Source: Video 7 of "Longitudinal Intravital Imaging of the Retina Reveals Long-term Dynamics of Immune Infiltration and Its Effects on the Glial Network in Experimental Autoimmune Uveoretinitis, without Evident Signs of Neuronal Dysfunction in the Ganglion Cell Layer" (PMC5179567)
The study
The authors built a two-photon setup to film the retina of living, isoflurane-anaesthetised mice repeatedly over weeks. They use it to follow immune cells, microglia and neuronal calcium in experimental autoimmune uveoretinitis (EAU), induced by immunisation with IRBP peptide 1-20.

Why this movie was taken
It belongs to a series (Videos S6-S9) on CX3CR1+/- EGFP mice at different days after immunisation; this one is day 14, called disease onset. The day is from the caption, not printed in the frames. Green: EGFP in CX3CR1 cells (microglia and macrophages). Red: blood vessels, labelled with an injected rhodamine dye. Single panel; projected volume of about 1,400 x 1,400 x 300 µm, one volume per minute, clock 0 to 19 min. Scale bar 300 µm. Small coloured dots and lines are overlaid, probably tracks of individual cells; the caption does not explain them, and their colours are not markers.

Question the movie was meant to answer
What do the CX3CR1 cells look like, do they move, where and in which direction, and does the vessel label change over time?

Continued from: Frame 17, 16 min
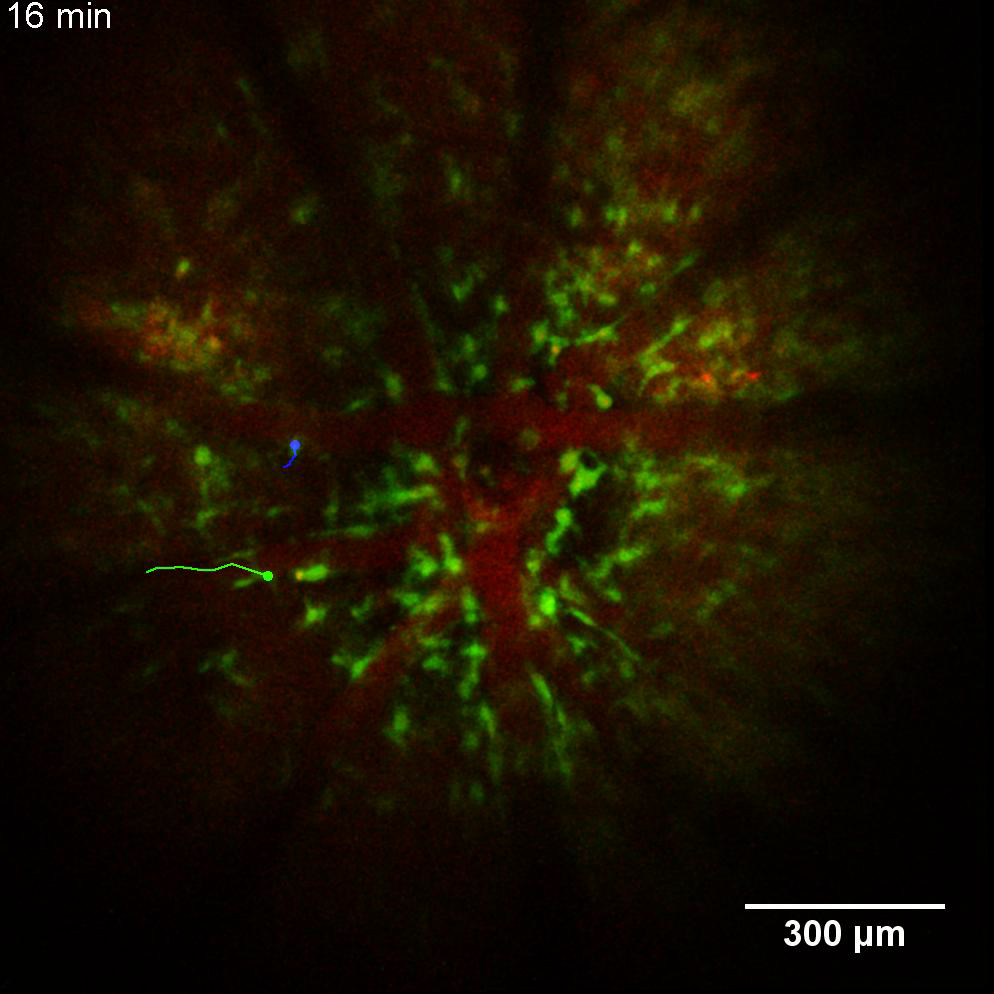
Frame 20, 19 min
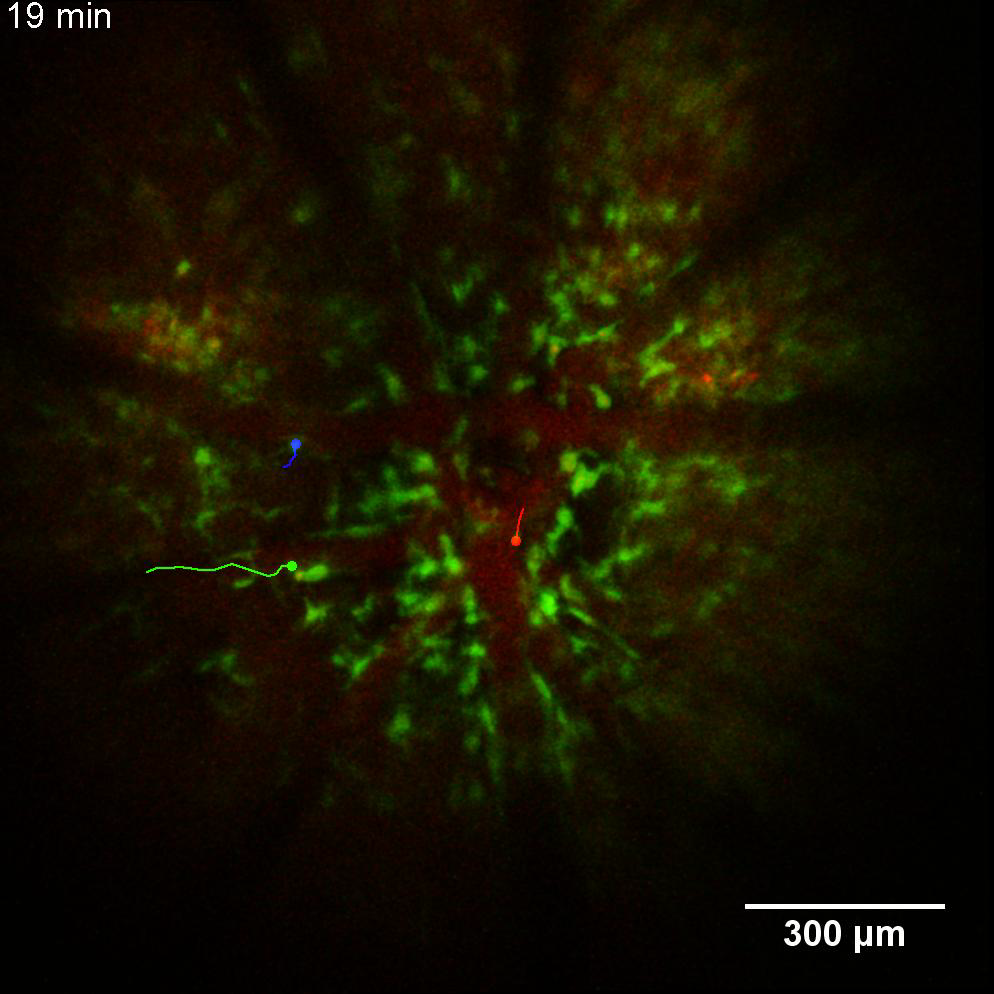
A second fast traveller appears on the large vessel at the disc, while the cell on the outer branch comes alongside the stationary EGFP-positive cell ahead of it. The new track starts at 17 min where vessels join and moves outward along the vessel in steps of about 19 and then 30 µm, similar to the branch traveller's fastest minute. That is far slower than free blood flow, so wall crawling is likelier; patrolling monocytes reach about 36 µm/min in arteries elsewhere [PMC5742122]. Two steps are weak evidence, and the projection cannot place the object inside the lumen.

The long-distance traveller covers another 42 µm or so, for about 230 µm in 14 minutes. Contact with its neighbour cannot be judged. The two travellers head in opposite directions relative to the disc, so there is no common pull toward it or away from it.

Most CX3CR1 bodies stay put, yet one elongated cell beside the disc withdraws a process: it shortens from about 33 to 22 µm in these three minutes while the body remains, so settled cells are still reshaping.

Vessel rhodamine drops by about 18% and the haze by about 13%, while EGFP is unchanged. Dye is leaving the circulation with no build-up outside, though an earlier breach cannot be excluded.

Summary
In EAU, autoreactive T cells recruit myeloid cells into a retina whose endothelium normally restricts leukocytes and plasma. At day 14, CX3CR1 cells crowd around the optic disc and along its vessels, as others have seen at this stage [PMC4336748]. Most stay put for 19 min (typically about 5 µm net shift, including residual drift), which suggests a largely settled population of microglia, perivascular macrophages or earlier arrivals.

Against it, a few tracked objects, presumably cells, move individually. One runs from the middle of a vessel to its edge, about 34 µm by 5 min, then stalls beside an established CX3CR1 cell until its track ends after 11 min. Another follows a vessel branch discward from 5 to 19 min, covering about 230 µm at roughly 16 µm/min. A third, moving outward on a large vessel, is tracked only from 17 min. A fourth is a visible EGFP-positive cell that creeps about 27 µm toward a large vessel, mostly after 12 min; its marker moves farther, about 39 µm.

Vessel rhodamine falls by about 65% between 0 and 19 min while EGFP falls only about 5% and stays sharp. That rules against focus drift and fits clearance of dye from plasma.

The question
The movie answers this largely for the population, less so for the travellers. CX3CR1 cells are mostly compact or elongated, cluster around the disc and vessels, and keep their places (0 against 19 min). Movement is sparse and has no common direction: toward the disc along a branch (8, 13 and 19 min), from mid-vessel to its edge (0 to 5 min), toward a large vessel (0 to 19 min), and outward from the disc (19 min). Only the slow creeper is clearly EGFP-positive; the faster objects are hidden by their markers, and none can be placed inside or outside a vessel. The vessel label does change: it fades steadily. Haze outside falls by about a third overall, apart from a brief field-wide rise around 11 min, so there is no progressive diffuse leakage. In the companion day 21 and 28 recordings the haze instead rises about 2.7-fold and 1.7-fold, so a leak of that kind would have shown. Day 7 resembles this movie, with vessels fading and no overall gain in haze. An earlier breach could still underlie the haze already present at 0 min.

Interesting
1. Rhodamine spots brighten inside CX3CR1 cells as the vessels fade. The one at the outer end of the bright cell beside the outer branch is present from the first minutes, grows about two thirds brighter by 16 min, then falls back; one in the cluster beside the vessel leaving the disc gains about half by 11 min and largely keeps it. EGFP at both is steady, so focus and capillaries are poor explanations, and uptake of escaped dye is plausible. Moderate confidence in the brightening, low in its cause; test with high-resolution stacks, spectral imaging and a dye-free control.

2. An elongated CX3CR1 cell beside the disc withdraws a process while its body stays put: about 49 µm long at 10 min, 40 µm at 15 min and 22 µm at 19 min. Nearby, CX3CR1 cells border a dark space 25 to 30 µm across throughout the movie, and its thin outer rim has a gap again by 19 min. Settled cells are thus still reshaping. The retraction is clear, its trigger unknown; test with vessel-wall and nuclear labels in three dimensions.

3. The EGFP-positive cell creeping toward a large vessel averages about 1.4 µm/min, close to the 0.9 µm/min of microglia in cultured young retina [PMC8608893] and far below the branch traveller's pace. It may be a microglial cell or macrophage moving through tissue, while the fast travellers behave like crawling leukocytes. Moderate confidence in the movement, low in the identities; test with drift-corrected 3D tracking and separate labels for microglia, monocytes and T cells.

